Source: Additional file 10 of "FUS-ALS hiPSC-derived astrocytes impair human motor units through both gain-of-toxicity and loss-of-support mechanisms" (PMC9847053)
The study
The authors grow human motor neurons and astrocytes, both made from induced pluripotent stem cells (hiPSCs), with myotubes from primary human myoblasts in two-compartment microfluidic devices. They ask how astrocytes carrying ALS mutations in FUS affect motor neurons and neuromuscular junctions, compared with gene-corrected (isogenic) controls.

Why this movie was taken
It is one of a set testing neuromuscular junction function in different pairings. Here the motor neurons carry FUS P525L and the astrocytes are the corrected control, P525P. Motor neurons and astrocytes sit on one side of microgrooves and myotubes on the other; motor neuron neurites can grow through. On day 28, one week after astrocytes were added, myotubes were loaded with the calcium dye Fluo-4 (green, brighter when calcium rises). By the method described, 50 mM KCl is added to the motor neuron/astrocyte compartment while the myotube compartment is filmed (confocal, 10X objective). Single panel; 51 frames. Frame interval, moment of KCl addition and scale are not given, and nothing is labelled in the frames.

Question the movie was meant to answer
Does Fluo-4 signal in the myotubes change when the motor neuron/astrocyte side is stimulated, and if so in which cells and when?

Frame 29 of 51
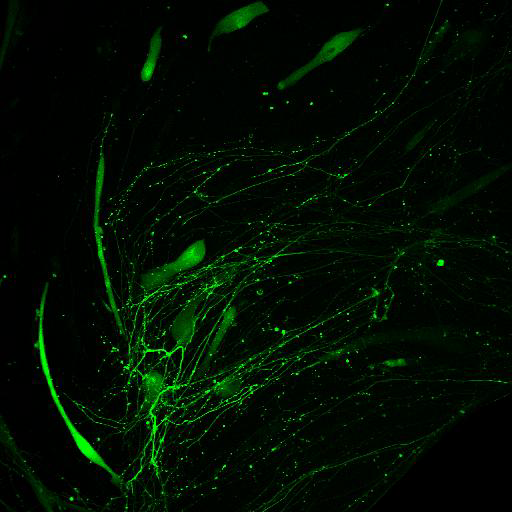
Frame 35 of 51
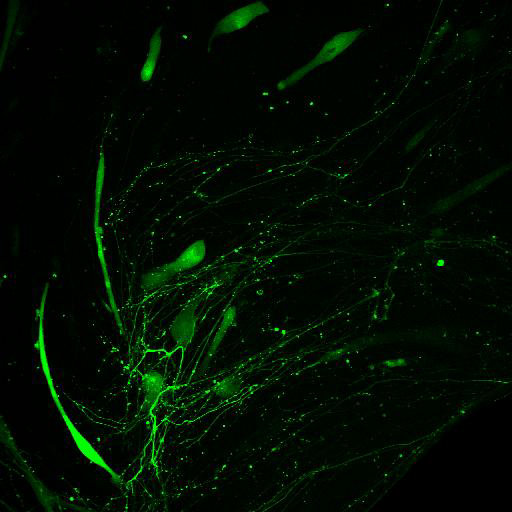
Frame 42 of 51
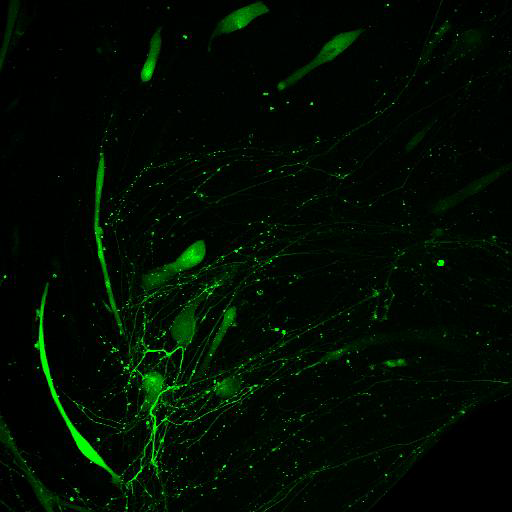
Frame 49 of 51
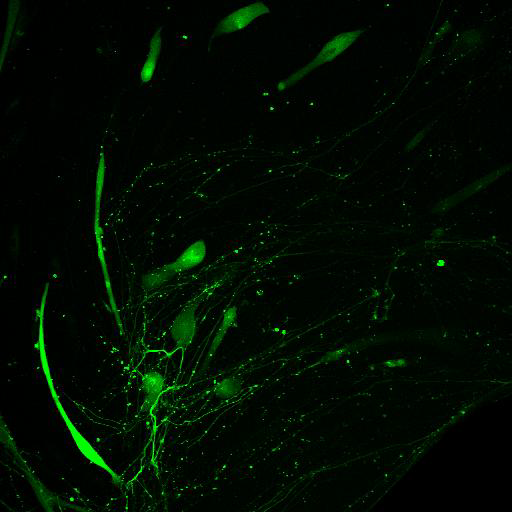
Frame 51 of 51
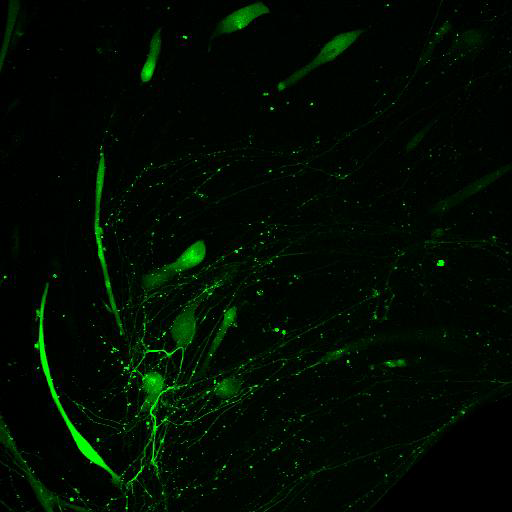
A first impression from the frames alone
A single myotube enters a lasting high-calcium state and does not recover. Frames: this cell is quiet through frame 26, doubles its Fluo-4 signal by 27, climbs in bouts to about 2.6 times baseline by 35, and is still high at 51, while no other myotube does this. By the earlier notes, responding myotubes in sister recordings fall back within roughly 5-12 frames. Established knowledge: nicotinic receptors desensitise under continuous acetylcholine, so a purely synaptic drive would be expected to wane. Inference: a trigger may have switched the cell into a self-sustaining state through repeated firing, a depolarised plateau, store-operated entry or failed clearance. Early calcium overload is another possibility. Saturation and the single cell limit confidence.

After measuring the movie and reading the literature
One muscle cell switches to sustained calcium spiking
About 18 frames after the nerve fibres respond, one muscle cell starts a train of calcium spikes and stays bright until the film ends; repeated spiking is seen, but whether the calcium floor itself also rises, and whether nerve drive causes it, cannot be told.

First, what could not be settled. There is no blocker, voltage signal, known frame interval or unstimulated control, and the test of whether calcium fully clears between spikes proved too weak. I therefore withdraw the stronger claim of normal clearance.

What is seen is one cell in one film. Between frames 26 and 27 a curved myotube doubles (56 to 117) and is still 155 at frame 51. In unclipped pixels it ends at 3.15 times its start. No other myotube in this film does so; among 14 segmented bodies the only other lasting one is neurite tissue. The state is jagged: repeated drops and rebounds throughout the cell, with jitter some twenty times that before onset and almost none around it. A shared 10-13% gain adds to the later climb but cannot explain it.

The likeliest process is repetitive firing, with transients overlapping. Ten drops of more than 10% show that calcium is still being removed, at rates within the range of eight fitted sister transients. Yet several measurements lean the other way. The one clean three-point drop points to a floor of 63, above the pre-onset 43, with a range of 11-73; the fall slope is 0.85, against 0.72-0.78 in simulations without a raised floor; and simulations with a raised floor can give the same fall ratios. The late drops are shallower, and the signal never goes below 98 after frame 34. So spikes on a partly raised floor remain open, and the first reader's choice among repeated firing, plateau or partial clearance failure cannot be made. Overload is unsupported: shape is unchanged, but no death marker exists.

Nor is stimulation shown to be the cause. The cell lags neurites by about 18 frames and climbs as they fade. In the P525P+P525P film one structure is high and jittery from frame 1, before its background rises near frame 8, then stops and restarts. That is one structure, with unlabelled KCl timing, so it weakens the stimulation link without removing it. One cell in P525P+P525L spikes briefly and repeatedly. Two regions under direct KCl stay high smoothly. The exact pattern repeats in 0 of 5 films. No genotype claim follows.

The paper scores peak and active fraction; Fig. 6J's curve for this pairing returns to baseline. Paced mouse myotubes already show a summed 'rough tetanus'. What remains is a single unpaced human example.

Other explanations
1. Raised floor as the main process (depolarised plateau, store-operated entry or partly failed clearance), ripples secondary: 0.20. For: clean fall extrapolates to 63 vs 43; signal never below 98 after frame 34; slope 0.85 above fixed-floor simulations. Smooth plateaus exist under direct KCl. Against: repeated large falls; ripple dominates early; floor range includes baseline. Overload or death specifically: 0.03; no blebbing or shape change in 25 frames, no death marker.
2. KCl reaching the myotube side: 0.05. For: slow pre-onset creep. Against: other myotubes do not light up as in the direct-KCl film.
3. Focus, gain or clipping artefact: 0.02. Shared changes are about 10-13%, too small.
Source of drive (a separate question, untested): nerve versus intrinsic or spontaneous, about even. For nerve: onset follows neurite activation, a neurite bundle lies close. For intrinsic: neurites fade while the cell climbs; the P525P+P525P structure is high from frame 1, before the background rise at about frame 8, though KCl timing is unlabelled and this is one structure.

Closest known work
Nearest opened: PMC5593883 (passages): light-paced C2C12 myotubes, separate transients at 1 Hz, summing at higher rates to a 'rough-tetanus'-like high calcium level. Same: serrated summed plateau. Differs: mouse line, imposed pacing, no nerve. Left as new: only that one human myotube in this co-culture shows a serrated high state, unpaced, starting late after nerve-side KCl.
PMC10496371 (opened): mouse tri-culture, contraction both spontaneous and motor-neuron driven; no lasting plateau in passages read.
PMC9361872 (opened): prolonged Fluo-4 'calcium bombs' at endplates with acetylcholinesterase blocked; focal, ours fills the cell.
PMC11222430 (opened, a check, introduction hits only) and PMC9655384 (opened): no match in passages seen.
PMC4672046 (not opened; abstract): spontaneous and evoked action potentials in human stem-cell myotubes.

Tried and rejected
Rejected: clipping (unsaturated pixels show a larger rise); flicker (ring and rest of frame flat); focus shift as sole cause; clear twitch motion (midline changes about 1 px or less). Tried and inconclusive: floor regression has too little power by simulation and bootstrap; the clean fall 29-31 favours a raised floor but its range includes baseline (extrapolated floors 82 vs base 52 in the upper part, 47 vs 37 in the lower). Whether the two P525P+P525P ROIs are one cell: levels r=0.80, frame changes r=-0.16. The automated census mixes neurites with myotubes and missed that cell, so its counts are rough. In the direct-KCl film it merges the network into one body.

